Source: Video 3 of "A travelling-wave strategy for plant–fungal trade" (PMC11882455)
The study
The authors grow arbuscular mycorrhizal fungi with carrot root organ cultures in two-compartment Petri plates. The fungus, but not the root, can cross into a second compartment covered with cellophane. An imaging robot follows the architecture of the hyphal network at low magnification, and high-magnification videos record the contents of hyphae at known positions. The hyphae are aseptate (no internal cross-walls).

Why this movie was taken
It is given as an example of the high-magnification videos used to measure cytoplasmic flow. The fungus is Rhizophagus irregularis strain A5. Imaging is label-free bright-field with a ×100 objective, so there is no dye or fluorescent marker; any organelle or other object with enough contrast can be seen. Single view, greyscale. The printed clock runs from 0 to 20 s; such videos were recorded at 20–25 frames per second. Scale bar (white) 10 µm. Colony age, position in the network, and which arms lead towards the root or a growing tip are not stated.

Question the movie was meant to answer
How, if at all, do the contents of the hyphae move, in what directions and how fast, and does this vary over time or between hyphal segments?

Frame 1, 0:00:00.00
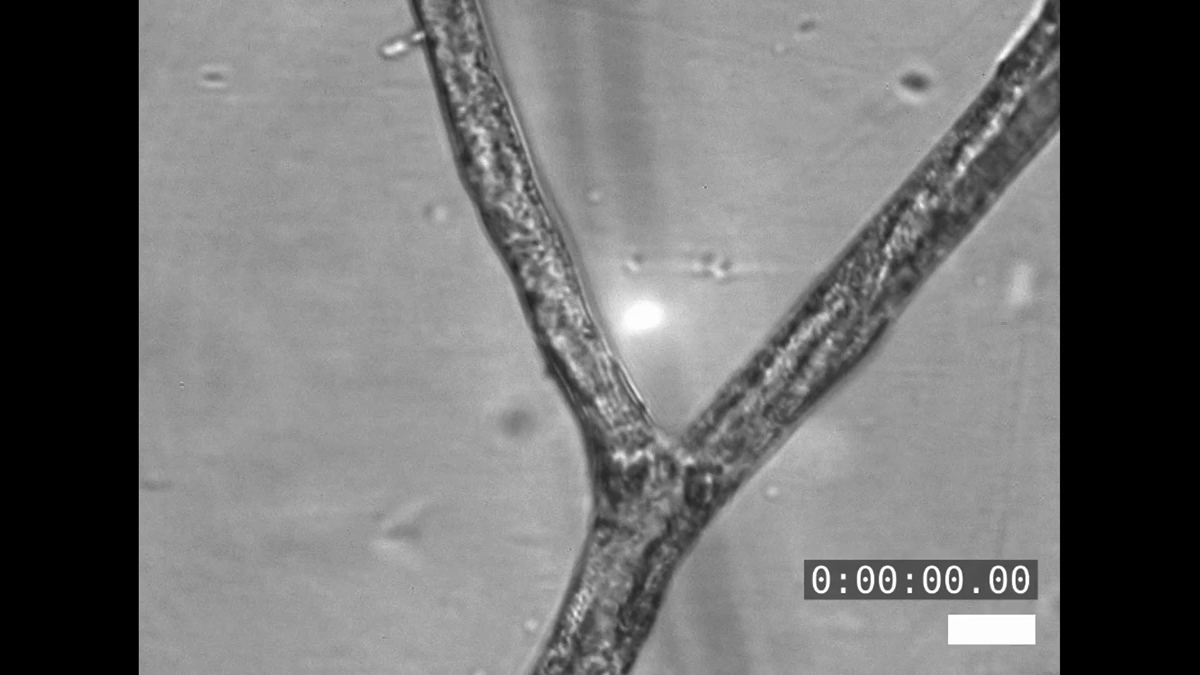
The fungus here is a living branch point in its transport network: three hyphal arms, each roughly 8–10 µm wide, meet at a Y and appear to share one continuous cytoplasm. I see no cross-wall at the junction, as expected for aseptate hyphae. In arbuscular mycorrhizal fungi generally, such tubes carry nuclei, mitochondria, lipid droplets, vacuoles and polyphosphate. Carbon taken from the root, largely as lipid and sugar, must reach growing tips, while phosphorus taken up by the outlying mycelium must travel back to the root. Both directions therefore have to be served within the same tube, probably by a mix of pressure-driven bulk flow and motor-driven transport along the cytoskeleton. The movie will test whether contents move, which way, how fast, and how traffic is shared among the arms.

At time zero the hyphae look intact and full. Their walls are smooth, and dense granules fill all three arms and the junction, with no emptied, retracted stretches to suggest dying hyphae. Without labels, contrast comes from refractive differences, so individual granules cannot be assigned to an organelle. In the two upper arms the granular material forms lengthwise streaks beside smoother zones, perhaps cytoplasmic strands alongside elongated vacuoles. That fits organised lanes, but a single frame cannot show motion or direction.

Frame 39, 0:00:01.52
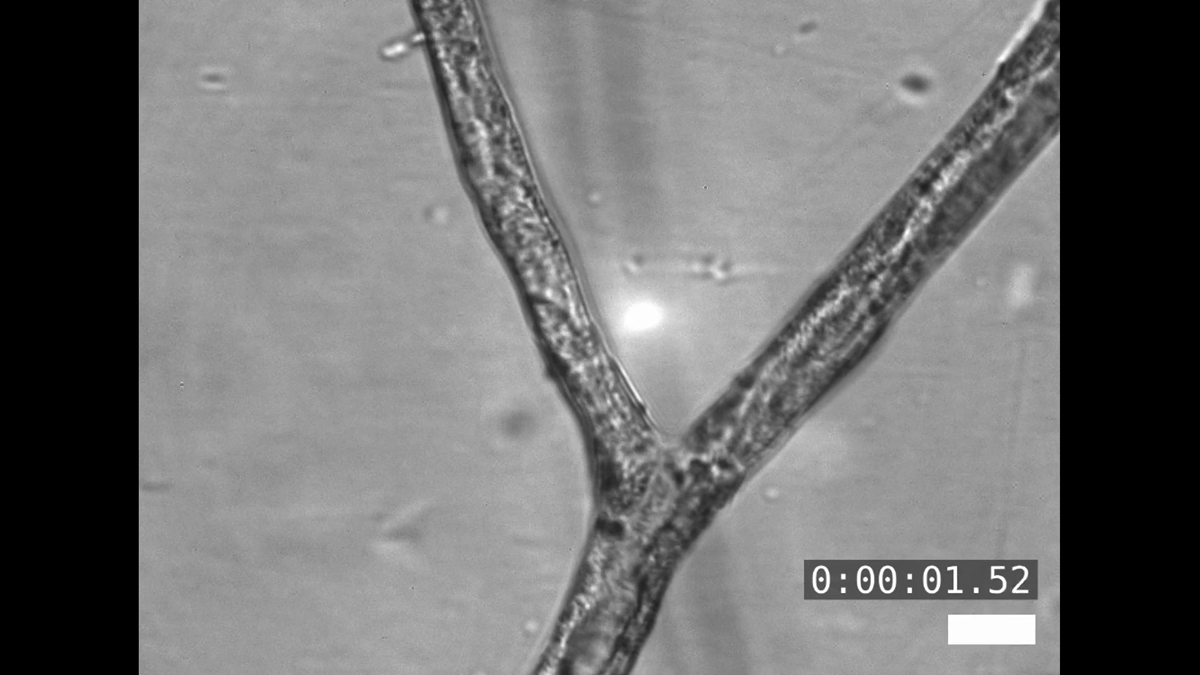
The fungus runs two-way traffic from the first second, and does so within single arms. In the left arm most granules travel away from the junction at about 5 µm/s, while other granules stream toward it at 7–9 µm/s. The two streams overlap in the image, so they probably pass side by side or at different depths. The lower arm sends granules up both flanks toward the junction at about 5 µm/s, including the dense strand that continues into the right arm, while part of its centre moves away from the junction. The right arm carries contents outward at 5 µm/s, except in the inner half of its mouth, where bodies drift back toward the fork at 3–4 µm/s.

One pressure gradient cannot push a tube's contents both ways, so motor-driven lanes and bulk flow probably coexist. Simultaneous two-way transport in single hyphae is known in arbuscular mycorrhizal fungi (PMC6584331). The lanes outlast the granules in them, and the walls stay fixed, so wall contraction is an unlikely driver.

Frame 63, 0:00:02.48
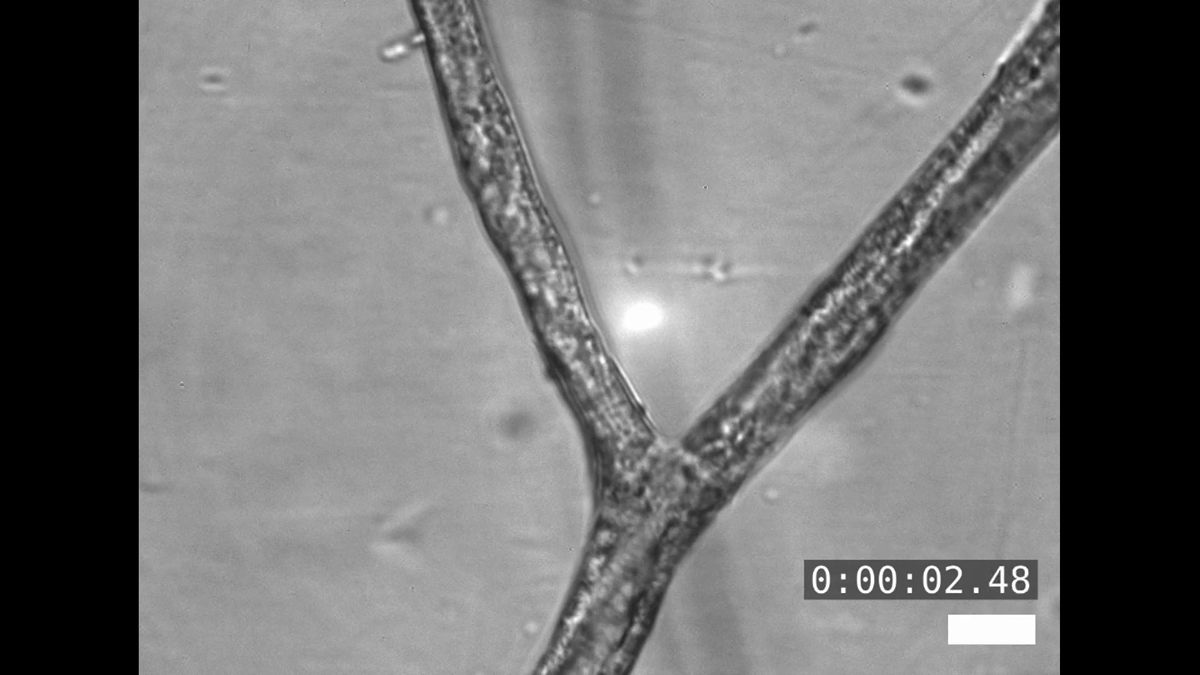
The fungus keeps its two-way traffic going and sends an unusually fast packet toward the junction along the left arm. This dark, organelle-rich packet enters from the far end of the visible arm and runs at about 15 µm/s, against a stream that still leaves the junction at 5 µm/s. The fast counterflow probably reflects bulk flow superimposed on a steadier stream, though the driving force cannot be seen.

At the right arm's mouth, bodies in the inner half continue back toward the fork at about 4 µm/s while the outer half flows outward. A few dense granules lie between these opposed streams and shift by only about a micrometre, as expected where opposing flows cancel; tethering could look the same. The strand on the lower arm's outer side keeps feeding the right arm at 5–6 µm/s. On the left of the junction, a compact clump fades by 2.48 s, leaving scattered granules, so it was either carried off or moved out of focus.

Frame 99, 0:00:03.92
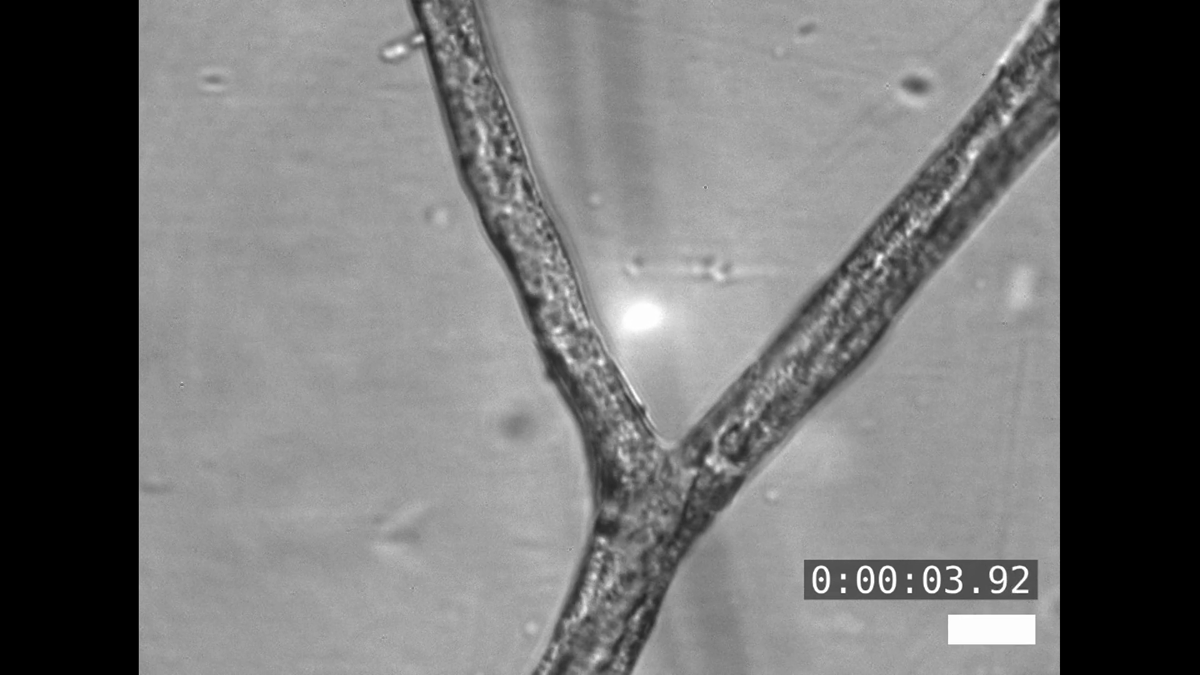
The fungus brings the fast packet down the left arm to the junction, which it reaches by about 3.9 s after covering some 40 µm at about 15 µm/s. Other granules from the left arm continue through the junction into the lower arm's centre, moving away at up to 8 µm/s, between two flanks that bring granules up at 5–6 µm/s. The lower arm therefore carries opposite streams in the same stretch of tube.

At the right arm's mouth, the drift back toward the fork slows as bodies come within about 6 µm of it. A rounded outline roughly 3 µm across, perhaps a vacuole or a small eddy of granules, hardly moves there. This looks like a stalling stream rather than a permanently sheltered pocket. A thin refractile line briefly spans the mouth, then breaks up within about half a second, so it is probably a boundary between cytoplasmic domains rather than a cross-wall. Beside it, the strand from the lower arm runs on into the right arm's outer lane at about 5 µm/s.

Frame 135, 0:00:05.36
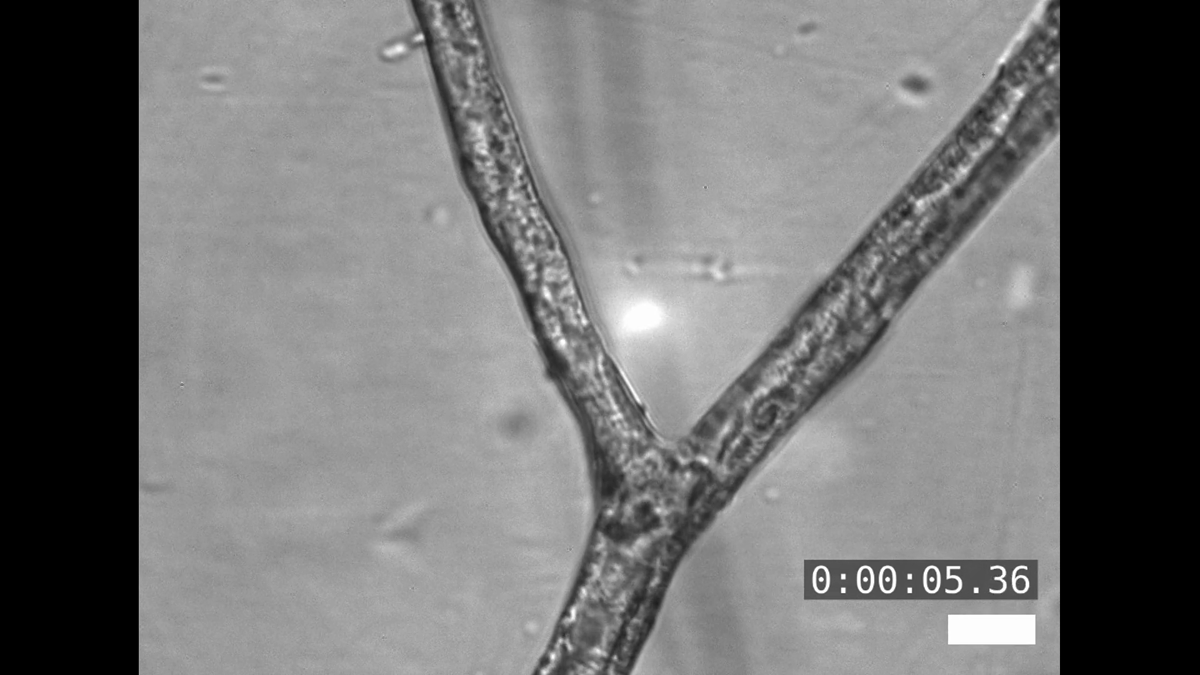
The fungus drives the fast packet from the left arm into the lower arm, where it stalls. The organelle-rich packet crosses the junction between about 4 and 4.5 s, then brakes from roughly 15 to 2–3 µm/s and spreads into a dense band across the mouth of the lower arm. The braking is probably caused by granules rising through the lower arm along both flanks at about 5 µm/s, although a soft vacuolar compartment below could also resist it.

The inner half of the right arm's mouth meanwhile reverses. The rounded body that had been nearly still moves about 4–5 µm away from the junction at roughly 3 µm/s, stretching and then resembling a coil with a trailing tail, as a soft vacuole or a swirl in shear would. Other bodies nearer the fork are still finishing their backward drift, so the turn spreads through this region rather than being instantaneous. The left arm's main stream continues outward at 5 µm/s, and inward pulses along it weaken.

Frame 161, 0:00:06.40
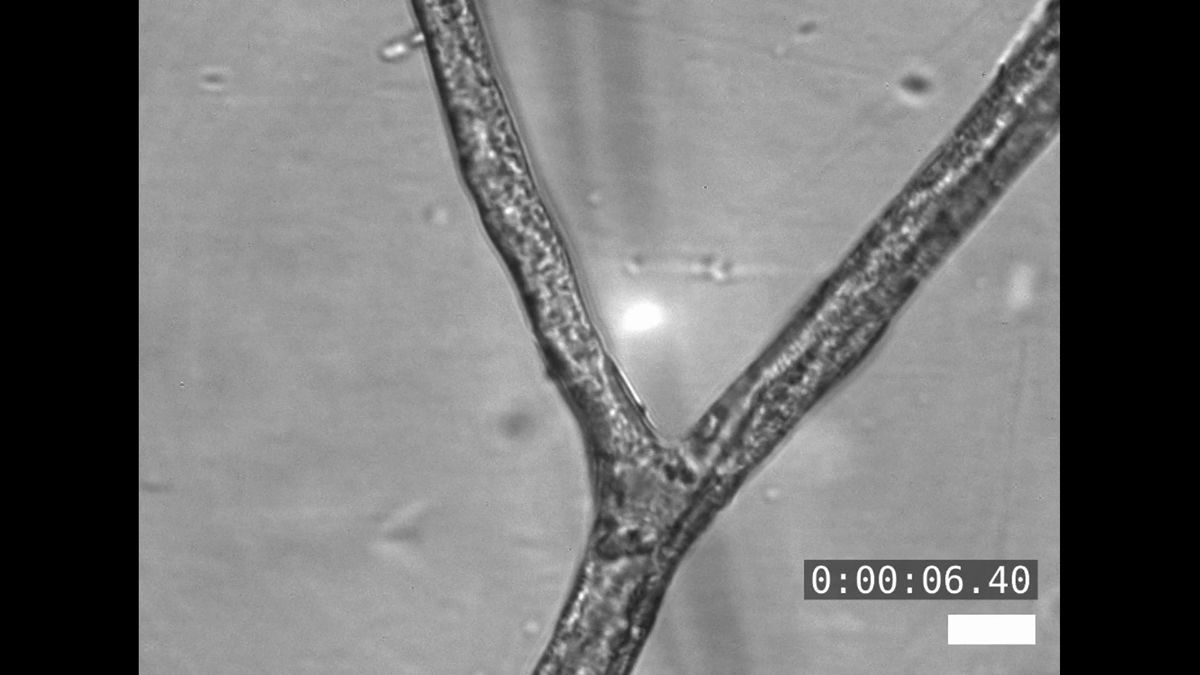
The fungus now drives both halves of the right arm's mouth outward, ending the backward drift beside the fork. The coiled body moves another 3–4 µm away from the junction and then loses its outline among the granules, which favours a deformable vacuole or a swirl over a rigid organelle. A small refractile body near the inner wall creeps outward more slowly, while farther along the arm every lane travels at 5–6 µm/s. Flow is thus slowest at the fork, although dark granules there that shift by only about 1 µm may also be tethered.

The dense band advances about 2–3 µm farther into the lower arm and flattens. Below it, granules still cross in both directions at about 5 µm/s, so the band probably lies where opposing streams meet. Beside it, the strand carries granules from the lower into the right arm at 5–6 µm/s. The left arm still sends most of its contents away from the junction, with weaker inward streaks.

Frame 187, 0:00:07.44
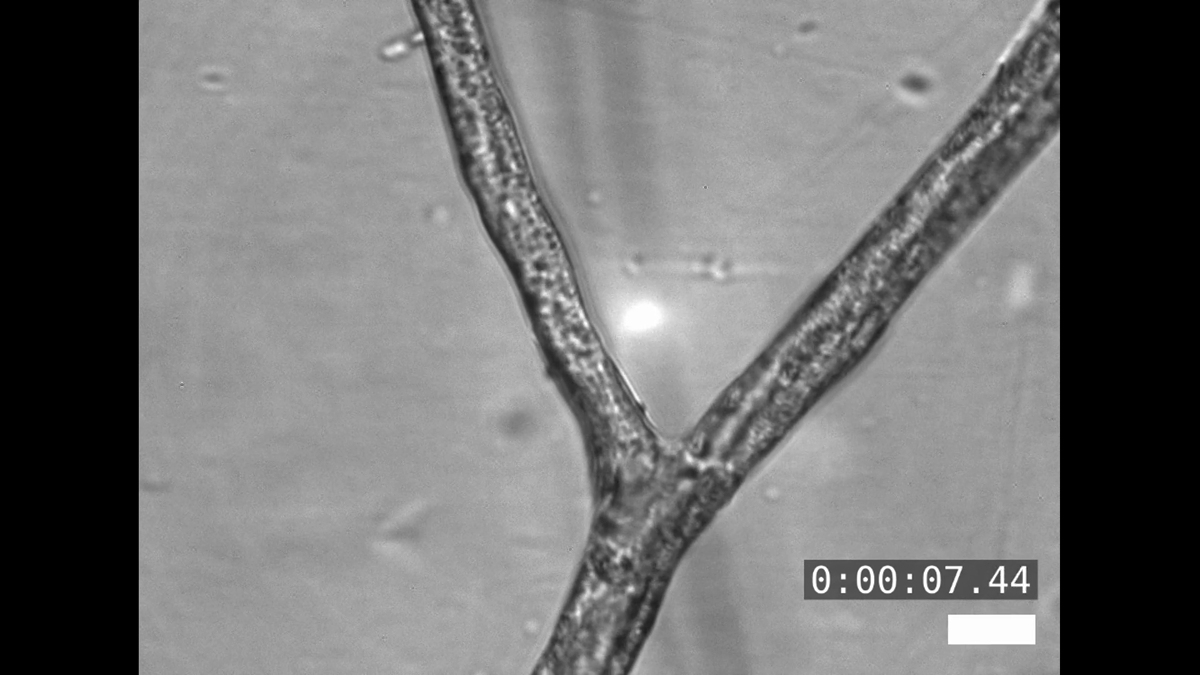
The fungus passes opposite streams beside each other in the lower arm. The dense band that came from the left arm descends another 4–5 µm, then stops at about 7.2 s and begins to break up. Alongside it, the outer strand keeps rising at 5–6 µm/s and turns into the right arm. Two-way traffic therefore occurs across one short stretch of tube, not only in different arms. The band's halt suggests that the push from the left arm is fading, or that resistance from below has grown.

Along the right arm's inner wall, the small refractile body picks up pace and moves roughly 3 µm away from the junction, while a second one appears behind it and creeps the same way. Farther from the fork this lane runs at about 5 µm/s, so bodies accelerate as they leave the slow region. Dark granules at the entrance shift by less than about 1 µm. A refractile boundary forms where the strand meets smoother material at the right arm's mouth, probably an interface between cytoplasm and vacuole.

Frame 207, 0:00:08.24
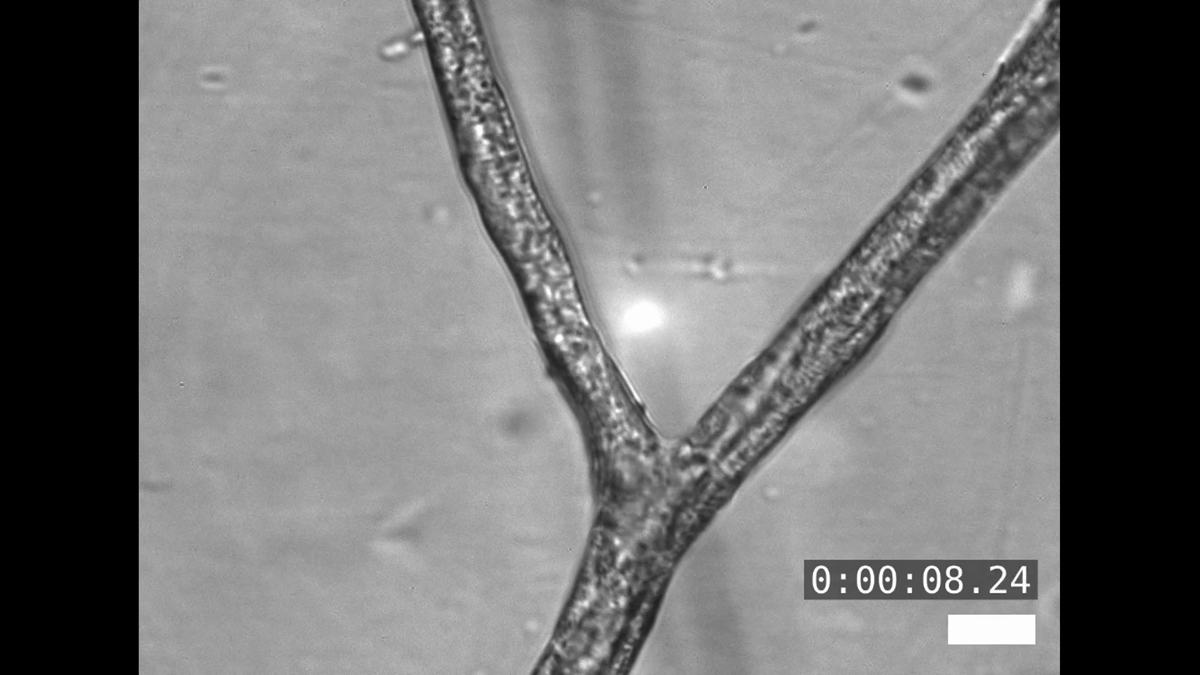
The fungus stops pushing left-arm material down the lower arm's centre, and the flow there begins to turn. The remnants of the dense band stay put as loose granules, while material along the centre and left wall starts rising toward the junction. The outer strand keeps rising at about 5–6 µm/s and runs directly into the right arm's outer lane, as the refractile boundary at that mouth breaks up. The boundary was therefore temporary, and the lower arm is probably the main supply of this lane.

Along the right arm's inner wall, two small refractile bodies advance outward; the trailing one covers about 3 µm, slowly at first and then faster, much as its predecessor did. The lane farther out runs near 5–6 µm/s. Dark granules at the entrance still shift by less than about 1–2 µm, and slow flow or tethering remains possible. The left arm's main stream keeps leaving the junction at 5 µm/s, with inward pulses of 4–8 µm/s passing through it.

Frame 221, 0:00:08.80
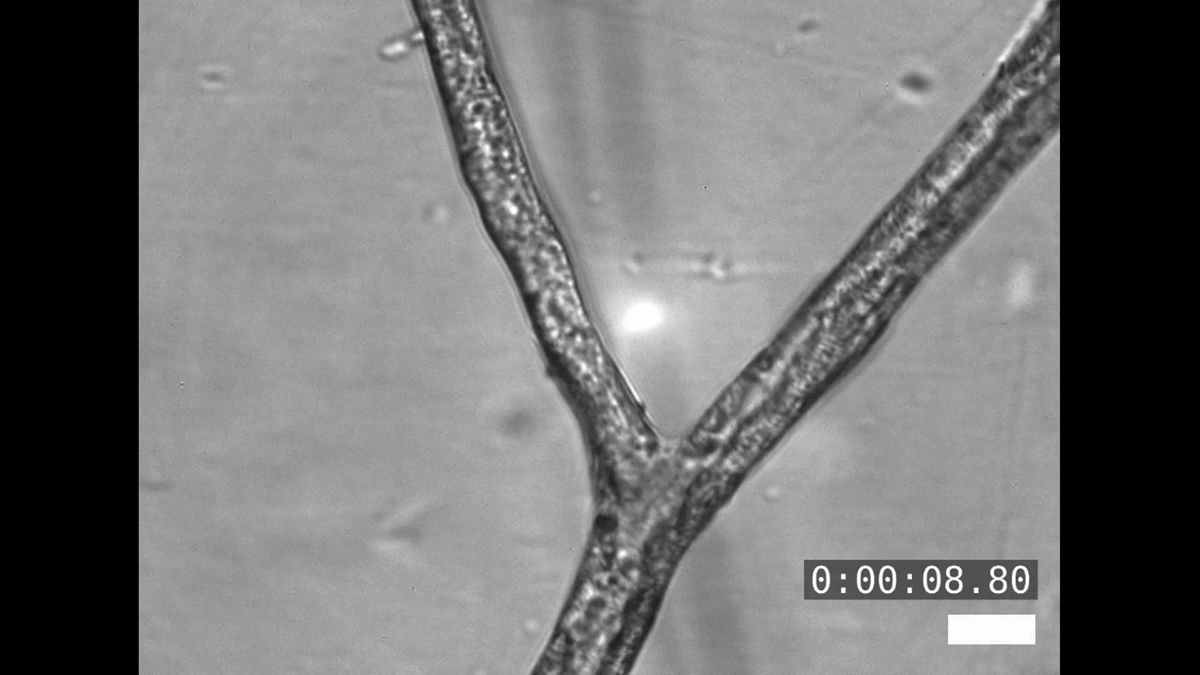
The fungus now moves most of the lower arm's contents toward the junction. In its centre, deeper than the remnants of the old band, granules rise at about 5–6 µm/s, joining the strand that has carried material to the right arm throughout. The centre therefore reverses within a few seconds, which suits a shift in pressure balance among the arms; a slight change in focus alone would not turn a followed band around.

Along the right arm's inner wall, a dark body beside a smooth, perhaps vacuolar, strip moves about 3 µm away from the junction, slowly and then faster, as earlier bodies did. On the opposite wall, below the left arm's base, a compact dark body about 2 µm across darkens over roughly 0.1 s and then hardly moves. It probably came into focus from another depth, and could be a lipid droplet, a nucleus or a small dense vacuole. The junction's centre becomes smoother, with the lower–right strand sharply bounded beside it.

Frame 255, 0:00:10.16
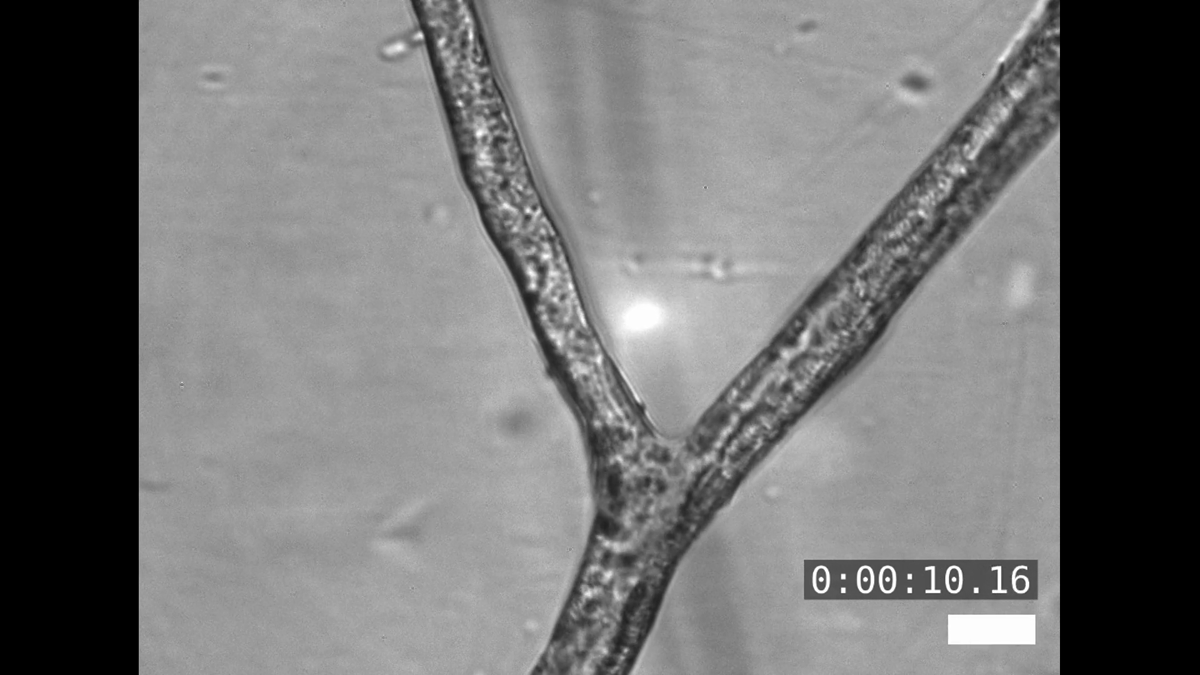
The fungus delivers another batch from the left arm into its junction against that arm's main stream. From about 9.2 s a cluster of dark bodies, each roughly 1 µm or less, leaves the left arm's base at about 6–9 µm/s and spreads into the formerly smooth centre. Farther up the same arm, most contents still travel the other way at 4.5–5 µm/s. Supply from the left arm therefore comes in bursts through a standing counterflow. The central smooth domain was temporary: either a vacuole pushed aside or granule-poor cytoplasm now refilled.

In the right arm, the dark body on the inner wall keeps moving outward, about 5–6 µm at a fairly steady 4 µm/s. The compact body below the left arm's base barely moves for 1.36 s while granules shift nearby, favouring anchoring or a very sheltered wall layer. The lower arm's strand keeps flowing into the right arm at about 5–6 µm/s, and most of the lower centre rises too, though remnants of the old band linger.

